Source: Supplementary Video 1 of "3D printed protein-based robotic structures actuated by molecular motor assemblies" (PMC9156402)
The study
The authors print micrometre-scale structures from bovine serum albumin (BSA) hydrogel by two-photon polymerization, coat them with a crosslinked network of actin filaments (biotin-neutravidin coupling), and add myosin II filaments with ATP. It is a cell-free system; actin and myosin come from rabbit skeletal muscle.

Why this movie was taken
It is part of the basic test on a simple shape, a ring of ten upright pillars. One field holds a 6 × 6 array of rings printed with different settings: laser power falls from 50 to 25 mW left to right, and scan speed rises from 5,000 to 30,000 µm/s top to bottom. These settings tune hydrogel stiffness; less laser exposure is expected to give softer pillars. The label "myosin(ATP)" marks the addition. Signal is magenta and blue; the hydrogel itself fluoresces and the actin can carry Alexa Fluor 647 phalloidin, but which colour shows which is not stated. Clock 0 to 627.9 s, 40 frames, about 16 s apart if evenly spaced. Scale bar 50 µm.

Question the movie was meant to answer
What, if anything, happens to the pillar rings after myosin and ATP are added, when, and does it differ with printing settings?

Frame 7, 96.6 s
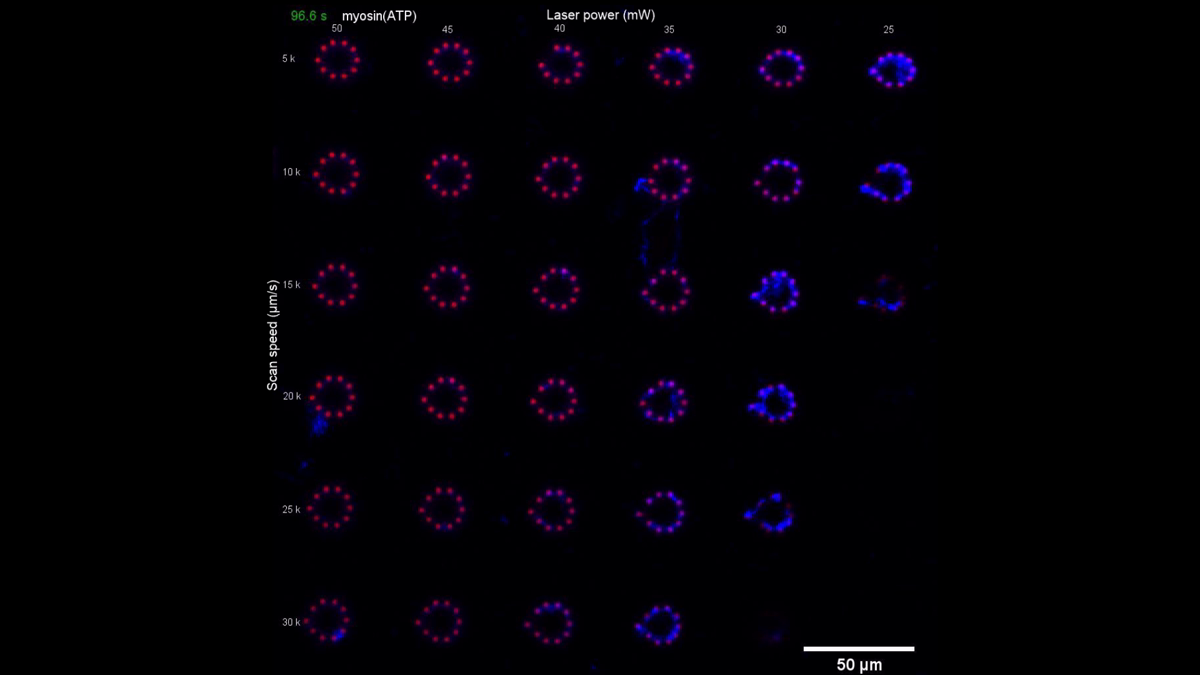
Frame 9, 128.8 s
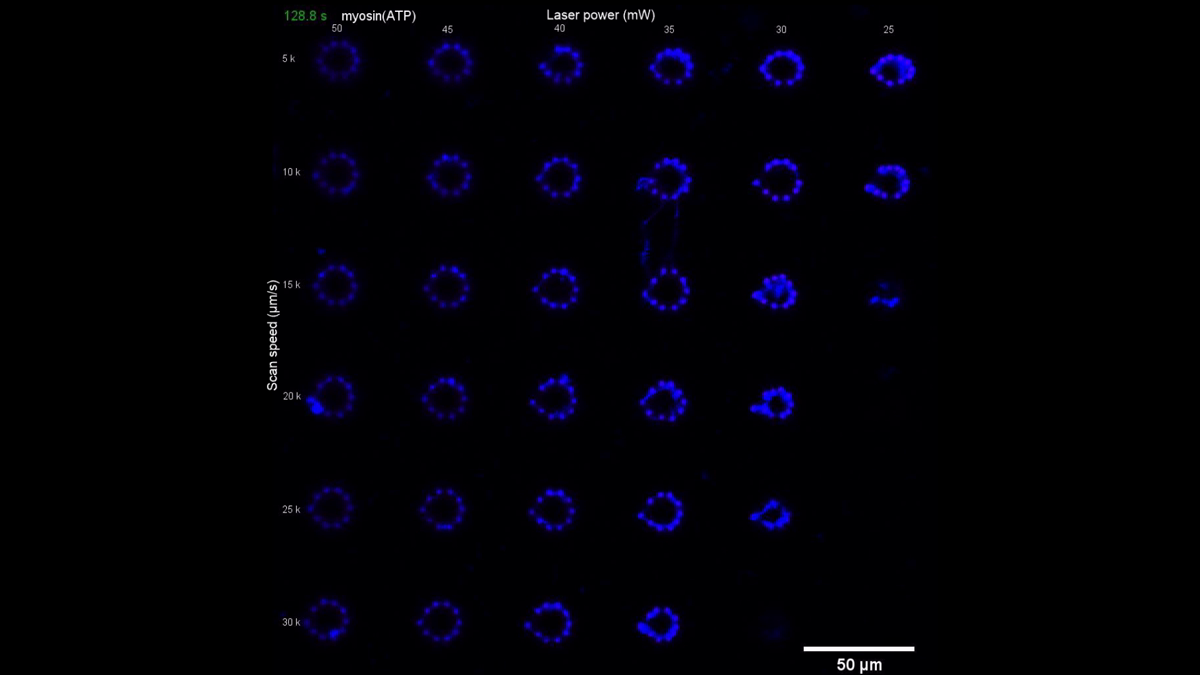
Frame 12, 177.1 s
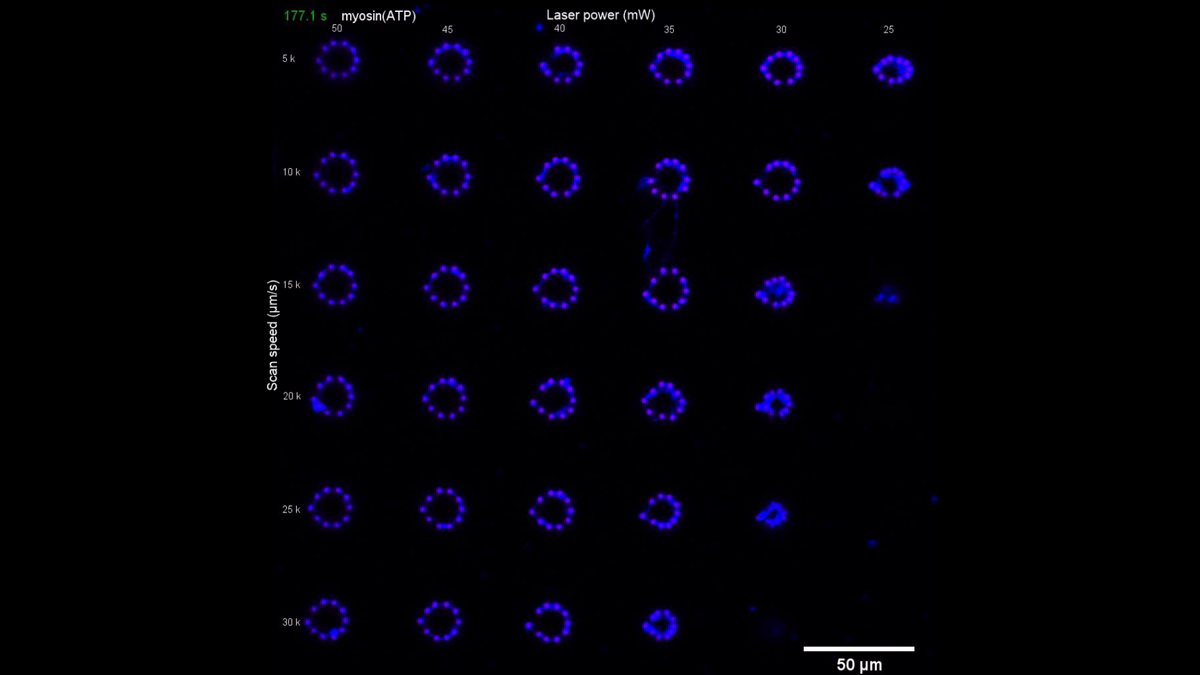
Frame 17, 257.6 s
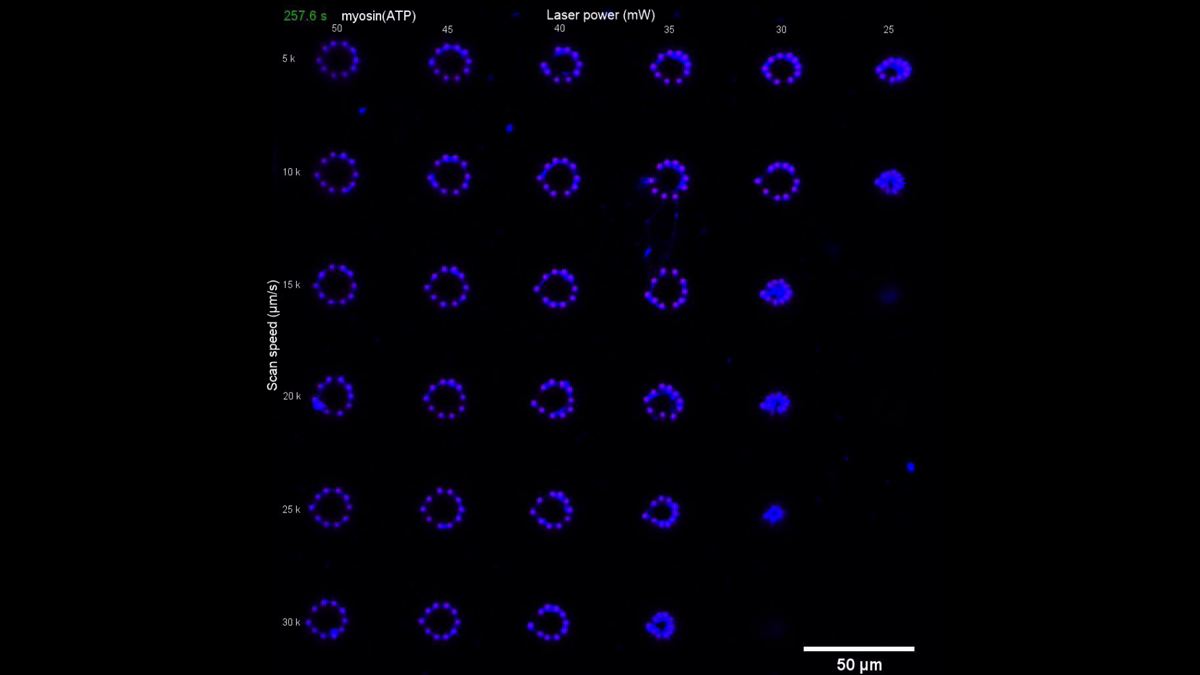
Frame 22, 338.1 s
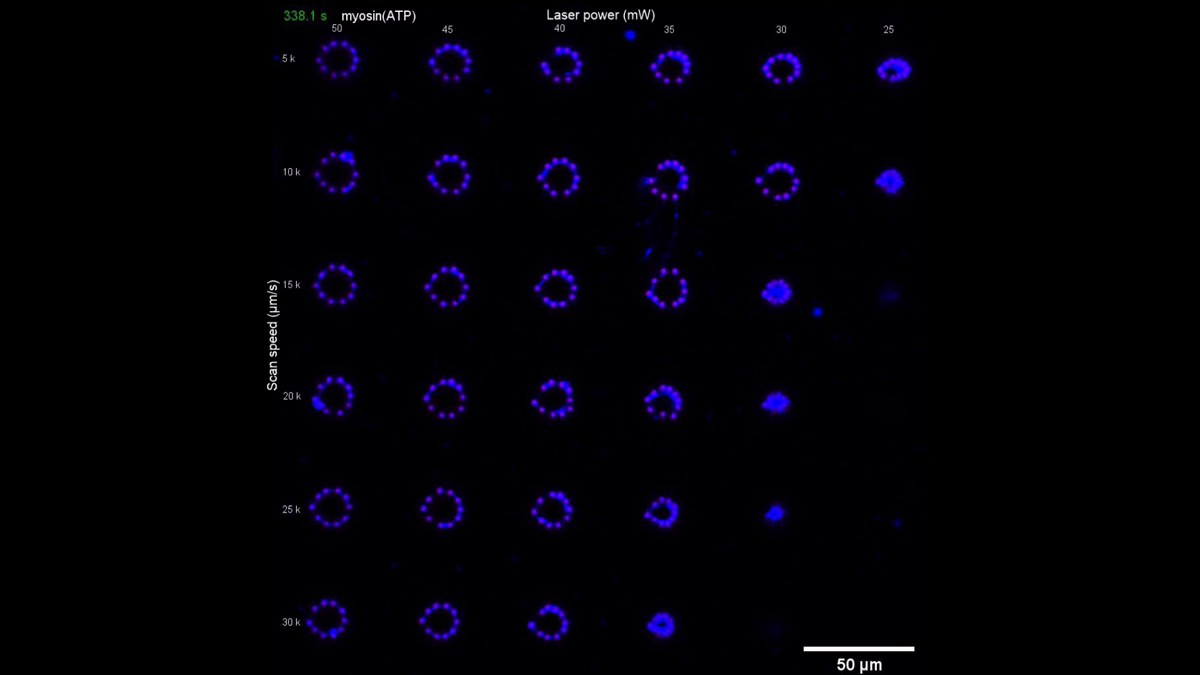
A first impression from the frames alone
Stiffer rings take longer to settle, opposite to a simple viscous network pulling elastic posts. The notes measured half-narrowing at about 145-180 s in softer rings and 190-275 s in most stiffer ones, with creep to about 420-500 s. If constant tension in a viscous coat acted on elastic pillars, stiffer pillars should reach balance sooner, because relaxation time falls with stiffness. Inference: tension itself may keep rising for minutes, through motor arrival, filament compaction or load-strengthened binding, and stiff pillars report that rise while soft rings are cut short by crowding. Slow yielding of the hydrogel under load is another option. The stiff rings would then serve as force gauges for slow force build-up.

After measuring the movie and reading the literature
Open pillar rings contract on similar time courses
In one movie, 20 rings of protein pillars that stayed open bent inward with no clear link between pillar softness and the time they took, while 6 soft rings that closed up finished sooner; this does not fit a pull limited by simple network drag, but why the pull builds over minutes is untested.

What cannot be tested comes first. There is one array and one motor addition, no second ring movie, no measured force, motor density or hydrogel creep, and blur hides the interval between frames 7 and 10.

The first reader saw soft rings reach half of their narrowing before stiff ones. I tracked pillars in the hydrogel channel in 30 of 36 rings. The group difference is real: 6 soft rings that close reach half-way at 165 ± 9 s, 17 open rings at 212 ± 25 s, although all 6 closing rings lose pillars from the track.

But this is not a trend with stiffness. In 20 rings that stay open, with a 3.6-fold spread of final deflection, the slope of log time constant on log deflection is 0.01 ± 0.10; with 21 and 24 rings it is -0.04 ± 0.09 and -0.11 ± 0.08. A slope of 0.5 would always have been found, one of 0.25 in two thirds of trials. So weak effects remain possible, and some measurements point to them: at frame 32 softer rings are slightly behind (p = 0.039, uncorrected), and at frame 10 the stiffest columns are further along. The reader's own refuting condition, that unpacked rings share a time course, is therefore met only approximately.

What survives is narrower. Simple drag against elastic pillars predicts a slope near one, and that is excluded here. The paper already replaces constant force by one that rises through load-dependent myosin binding. In all six versions of its model that I ran, half-time still falls steeply with stiffness; yet none reproduces the published timing fully, and slow motor arrival was not included. A common drive rising over about 135 s fits the open rings without a compliance-dependent lag. Slow force build-up is the likeliest cause, 0.55; gel yielding is not excluded.

Closing rings may be cut short by crowding, but they slow before nominal contact and had started by frame 7, so contact alone does not explain them.

The paper shows peak velocity against stiffness (Fig. 2j), velocity traces (Extended Data Fig. 7b) and final profiles (Extended Data Fig. 6), but in what I read no settling time against stiffness. Minutes-long build-up is known from light-activated actomyosin (PMC5007339). New here is only the weak or absent link between settling time and pillar compliance in open rings. Deciding needs repeat arrays, per-ring stiffness, stacks from time zero and pre-bound motors.

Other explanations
1. Hydrogel yielding under load with one relaxation time. Would also give like curves. No creep or unloading test; not excluded. 0.17.
2. Network drag with constant force, or the paper's feedback model with all motors present at once. Predicts faster settling in stiffer rings. In 6 of 6 variants I simulated (two readings of S33, three drag values) t50 falls steeply from 10 to 200 pN/µm; for Table 1 drag, 196 s at 35 to 45 s at 160. Against: slope near zero. For: slightly later softer rings at frame 32; earlier progress at frame 10 in the stiffest columns. Caveat: no variant reproduces Fig. 2i fully. The best gives 137 pN, 3.9 µm and peak 0.063 µm/s but peaks at 188 s, not about 78 s; S33 as printed gives t50 918 s at 35 pN/µm. A version with slow motor arrival was not simulated and is not excluded. 0.13.
3. Slow focus drift mimicking creep. Against: drift differs 43 to 3% between columns while curves agree from frame 17, and it is near-linear. It cannot be cleared for the stiffest columns or for frame 10. 0.1.
4. Other or mixed causes, including real but weak stiffness effects. 0.05.

Separate question, why 6 of 6 closing rings finish early: cutting the open-ring curve at 60-70% gives t50 161-173 s, as seen. Against: they slow before frame 15 (growth from frame 12 to 14, 4 rings: 1.21, 1.18-1.25; open rings 1.37, 1.32-1.45) and are ahead at frame 7. So cut-off by pillar contact alone 0.25; crowding of the coat, tip lowering, earlier onset or loss of tracked pillars may add. Not resolved.

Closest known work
Nearest opened: PMC9156402 itself (text, figures, supplement). Same system, rising active force, stiffness-independent final force, velocity against stiffness. Left as new: settling time against compliance in 20 open rings, open and closing rings kept apart, and the mismatch with the steep fall its model gives in my simulation.
PMC5007339 (passages): light-activated actomyosin, lag 0-100 s, linear 100-300 s, plateau after 300 s, and a model time scale for build-up of active stress. Same minutes scale; no graded elastic load. Slow build-up is therefore not new.
PMC5067607 (passages): contraction ends at maximal actin packing or when gel elasticity is too high. Akin to early stopping of closing rings; no pillars.
PMC3489786 and PMC6018151: found, not opened.
Searches returned little on force kinetics against load stiffness, so absence from print is weakly supported.

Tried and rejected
Claims from my first submission withdrawn or narrowed: 27 tracked rings (it is 30); overlap at every checkpoint (false at frame 32, 1.00 versus 0.97; p = 0.039); all columns sharing one curve (false at frame 10); a slope of 0.25 would have been seen (68% power); at least 5-fold range (3.6-fold in strictly open rings).
Other tests: no column trend; a row trend in t50 (rho 0.45, p = 0.04) not significant for tau (p = 0.13), uncorrected. Dropping the top row or rings below 0.9 µm leaves slopes of -0.05 to -0.08. Ring (0,0), the stiffest of the 17, has the earliest t50 of all (143 s), likely mixed with the refocus step. Ratios to frame 7 were unusable in open rings.

